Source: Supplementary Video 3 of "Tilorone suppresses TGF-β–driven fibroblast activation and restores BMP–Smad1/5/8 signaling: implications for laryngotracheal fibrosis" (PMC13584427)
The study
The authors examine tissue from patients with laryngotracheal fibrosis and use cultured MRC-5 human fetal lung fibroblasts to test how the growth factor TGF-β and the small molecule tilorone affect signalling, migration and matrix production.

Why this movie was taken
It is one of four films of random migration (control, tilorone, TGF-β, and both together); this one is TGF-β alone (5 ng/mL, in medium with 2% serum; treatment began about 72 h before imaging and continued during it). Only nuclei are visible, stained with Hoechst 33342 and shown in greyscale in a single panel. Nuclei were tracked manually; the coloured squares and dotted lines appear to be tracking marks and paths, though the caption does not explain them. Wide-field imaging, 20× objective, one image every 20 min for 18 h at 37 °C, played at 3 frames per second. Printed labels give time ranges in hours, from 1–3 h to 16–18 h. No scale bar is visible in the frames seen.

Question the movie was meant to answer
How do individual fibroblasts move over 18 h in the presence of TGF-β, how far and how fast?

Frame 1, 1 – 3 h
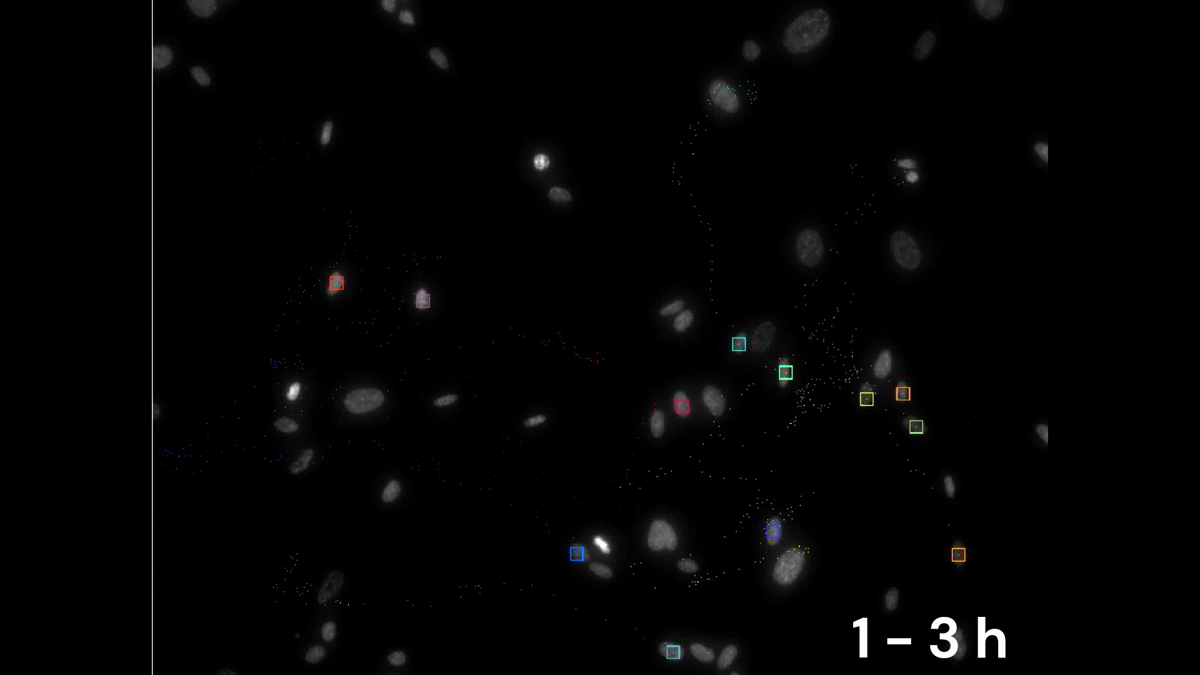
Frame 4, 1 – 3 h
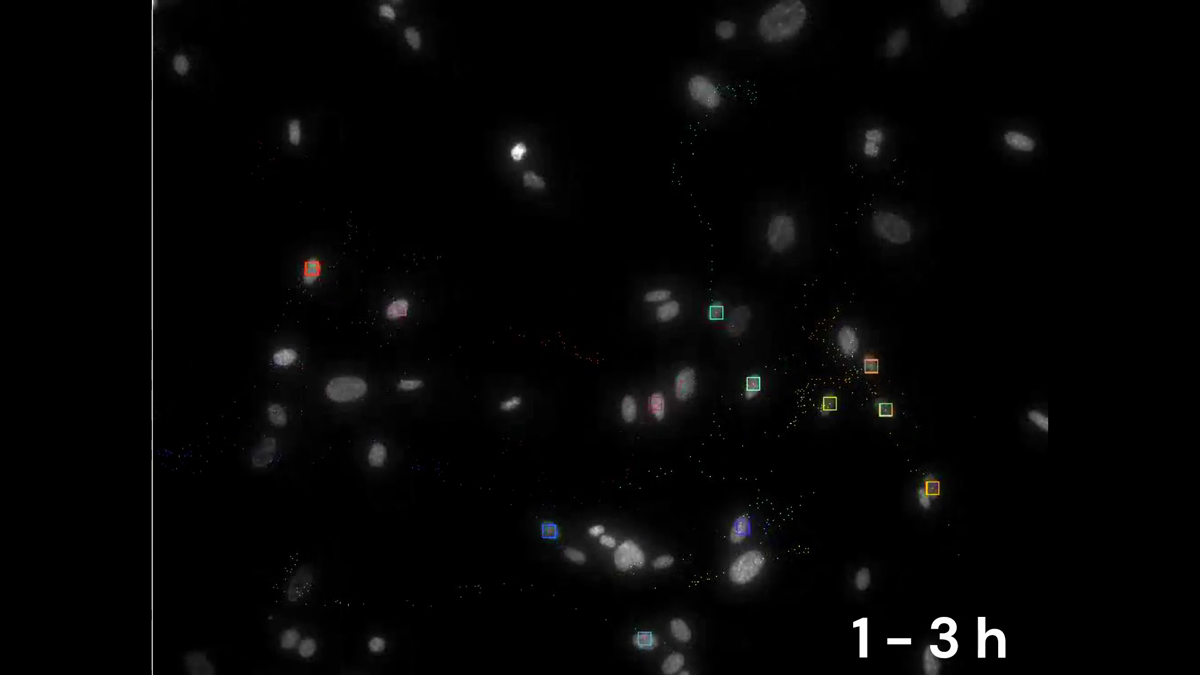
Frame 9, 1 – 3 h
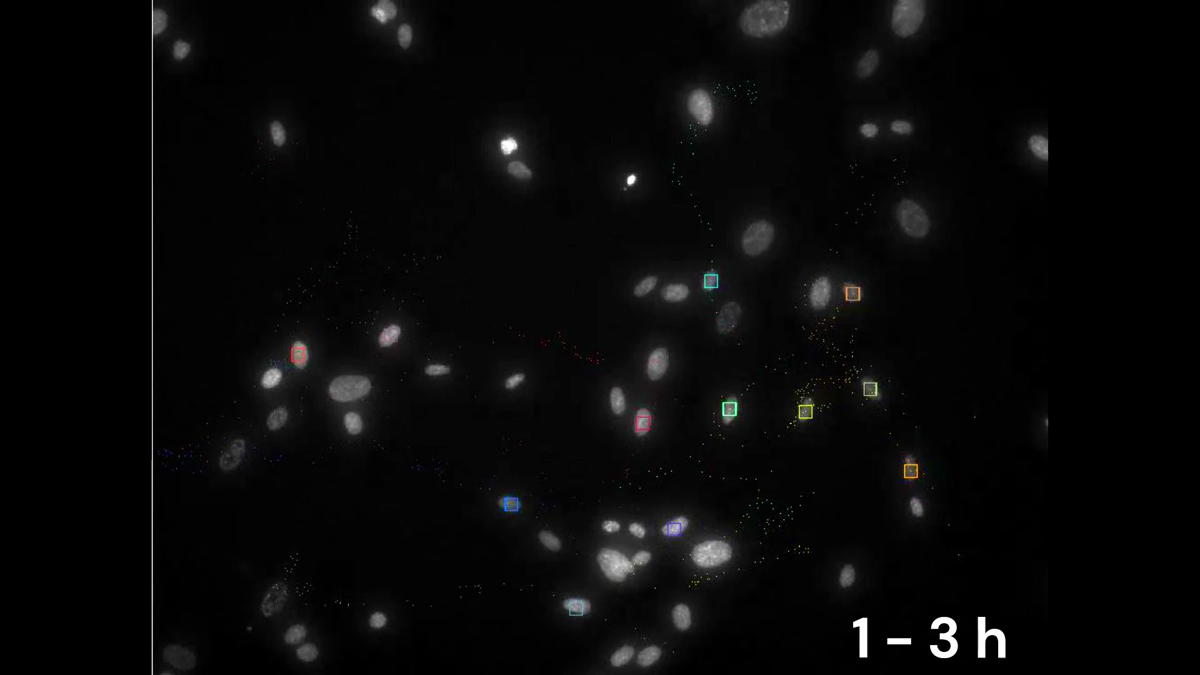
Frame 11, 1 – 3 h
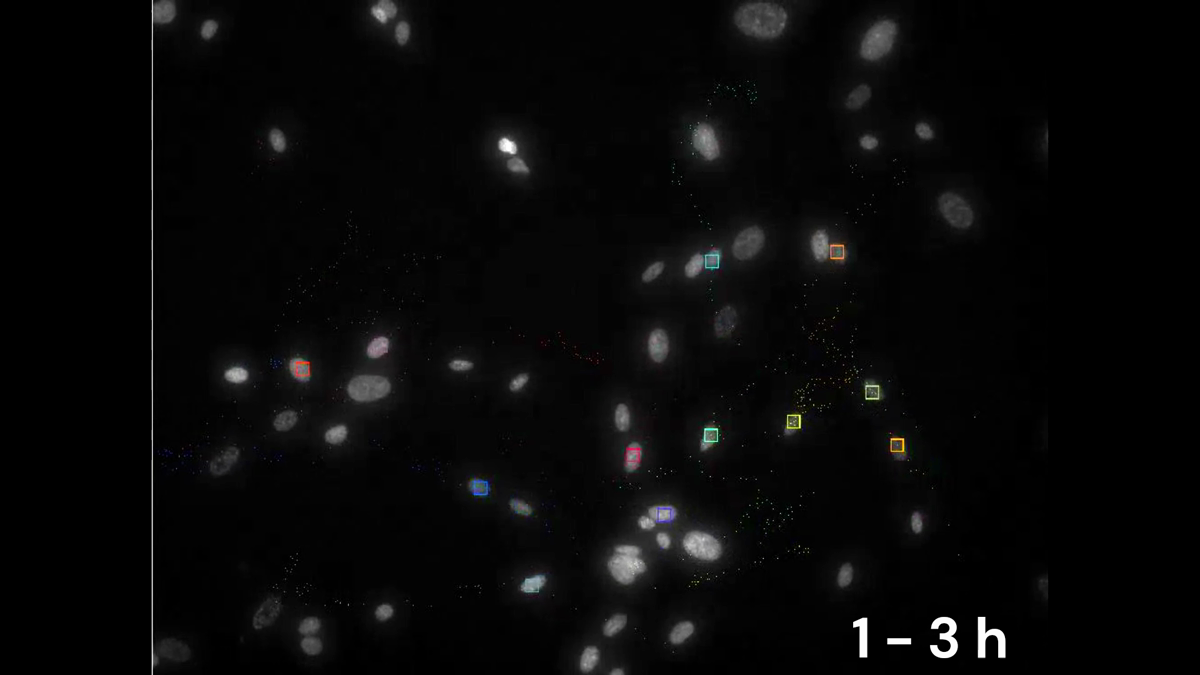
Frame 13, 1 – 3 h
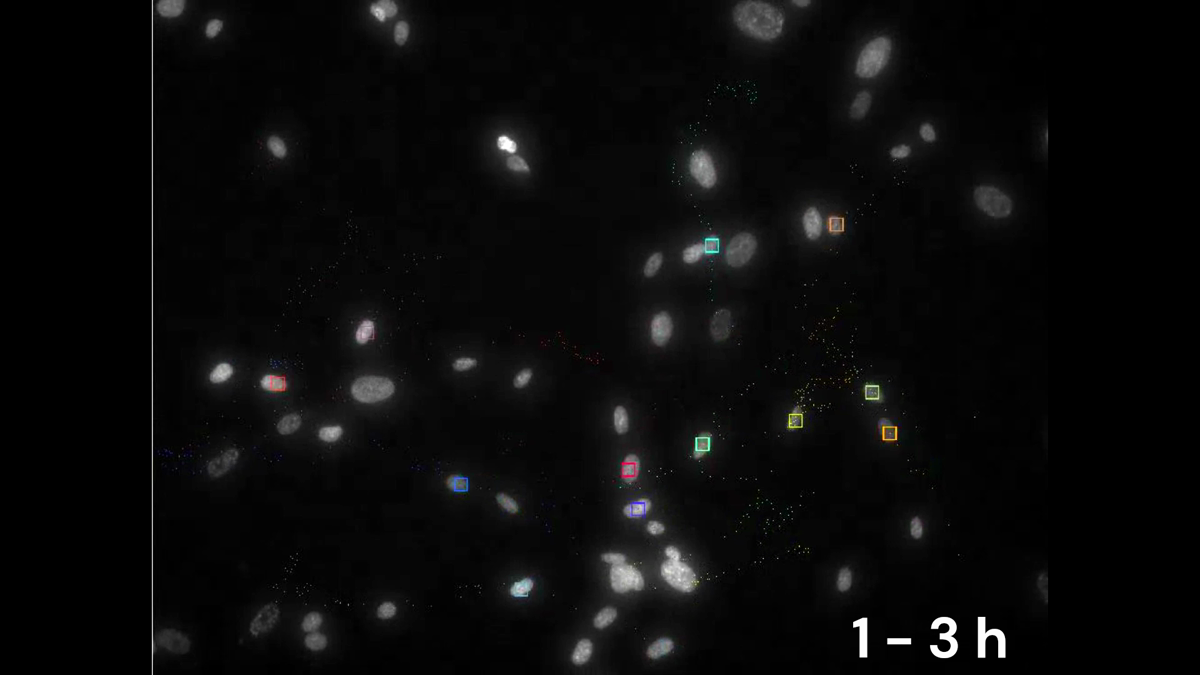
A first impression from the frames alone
Mitotic activity is bunched at the start of imaging and then seems to stop. Frames: one metaphase-to-anaphase transition and one probable fresh sister pair fall within about the first hour, and a third, abnormal compact nucleus is present from the first image. No clear sister separation is seen in the remaining 17 h or so, although the field holds dozens of nuclei. If the early rate had continued, more divisions would be expected, though the early count is very small. Established: Hoechst plus short-wavelength light can damage DNA and trigger a G2 checkpoint. Inference: cells already in mitosis finished or slipped while later entry was blocked. Low serum and prolonged TGF-β also suppress cycling, but neither predicts an abrupt stop when imaging begins. If right, the film records motility in cells stressed by the imaging itself.

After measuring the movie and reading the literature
Cell divisions found only as filming starts
In four films of lung fibroblasts, the only three divisions found were already under way when filming began (two with TGF-β, one in untreated cells), and none was found in the next 17 hours; stress from the stain and light could explain this, but so could cells that hardly divide in low serum.

What cannot be tested comes first. The files contain no unstained or non-imaged field, no light dose and no damage or mitosis marker, so neither phototoxicity nor a G2 checkpoint can be shown. Fig. 4 itself was not available.

What is seen is a simple imbalance: three divisions found at the very start, none later, in four fields of about 153 objects. In the TGF-beta field a bright plate carrying about twice the median DNA signal splits between frames 1 and 3 into two bodies of about one unit each. Another pair, already touching at frame 1, separates. In the untreated field a probable pair is fresh at frames 1-4. I reviewed 196 new interior tracks and 14 short sister-like ones over the four films and found no division after the first hour. The label, edges and tracking marks leave blind spots.

The untreated field shows that TGF-beta is not needed for this order of events. But both tilorone fields have no division at any time, which speaks against a general early burst. With only three events, the early rate is almost unknown: the lower limit for expected later divisions in the TGF-beta film is two to four. The small chance values were calculated after choosing the window.

One compact nucleus in the TGF-beta field spreads over several hours without splitting and without losing integrated signal. It may have left mitosis without dividing; that is one nucleus with no seen history.

Late in the films four nuclei shrink to bright bodies, at roughly 10-15 h: one with TGF-beta, two untreated, one co-treated, none established with tilorone alone. They look like dying nuclei, but four of about 153 does not establish imaging damage.

Imaging stress is my leading reading at 45%. Hoechst at lower concentration slows proliferation, near-UV reduces mitosis, and a related dye lowers entry while ongoing mitoses finish. Very slow cycling in 2% serum is close behind at 38%; the authors themselves use reduced serum to inhibit division.

The paper excluded 'dying, dividing, or damaged cells' from tracking without giving numbers in the passages read. Since the pattern is not confined to TGF-beta, it gives no reason to doubt the direction of the motility difference (inference). This is a quality warning of a known kind, in four representative fields.

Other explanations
(a) Nearly non-cycling cells after about 72 h in 2% serum, with a few early mitoses by chance: 38%. For: 0 early divisions in both tilorone films; at a 200 h doubling time the chance of no later division in 57 nuclei is 0.03, so very slow cycling fits one film; the authors use reduced serum 'to inhibit cell division' in the wound assay. Against: across all 152 nuclei that doubling time gives 0.0001, and the three events cluster at the start (post hoc p about 0.0002-0.001).
(b) Washing, cooling or staining holds cells in mitosis and releases them at the start: 10%. For: explains the early cluster and perhaps the compact nucleus. Against: needs (a) or phototoxicity for the later silence. Untested.
(c) Later divisions missed by detection: 5%. For: dim late frames, masked corner, tracking marks. Against: condensed bodies are readily detected late, and the daughters of event 1 stay recognisable for several images.
(d) TGF-beta-specific arrest beginning at imaging: 2%. Against: control shows the same order of events, and treatment began about 72 h earlier.

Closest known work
Nearest opened: PMC5962532 (passages). SiR-Hoechst cut mitotic entry by more than 40% during 18-19 h imaging in RPE1 and U2OS, with DNA-damage signs and G2 arrest, while mitosis kept its normal length. Same: fewer entries while ongoing mitoses finish. Differs: far-red dye, other cells, hundreds of cells, controls. Its introduction says Hoechst 33342 damages DNA and cites Purschke 2010 on its time-lapse phototoxicity (not read).
PMC11468280 (passages): Hoechst 33342 during live imaging reduces proliferation from 57 nM; deaths rise after 36 h at 1.8 uM. Differs: ARPE-19 and other cells, 4x objective, no mitosis timing.
PMC12738901 (passages): near-UV delays mitosis from 0.6 J/cm2; at 60 J/cm2 division falls by 80%. Differs: CHO and HeLa, measured light.
PMC8718804 (not opened; abstract opening): blue light alters PC3 motility.
Left as new: only that three early and no later divisions were found in these four MRC-5 migration fields.

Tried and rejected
Later division candidates rejected: lower-right pair at frames 20-30 (two nuclei meet and part), middle pair at 16-26 (already two), bottom pair at 16-19 (second nucleus enters); one-frame bright specks at frames 9 and 10, the upper-left body at 34-40, and the cluster entering at 73-77 (no daughters); co-treatment pair at u34-u45 (two overlapping nuclei); five control tracks left out of the first sheet and the short sister-like tracks. The unequal control pair near (408,445) is not counted. Raw late counts of compact objects were not used because many are tracking marks. Net nucleus number (about 54-60 early, 47-53 late) is not a division test because cells cross the edges. Brightness loss was not used as bleaching because the display is rescaled.

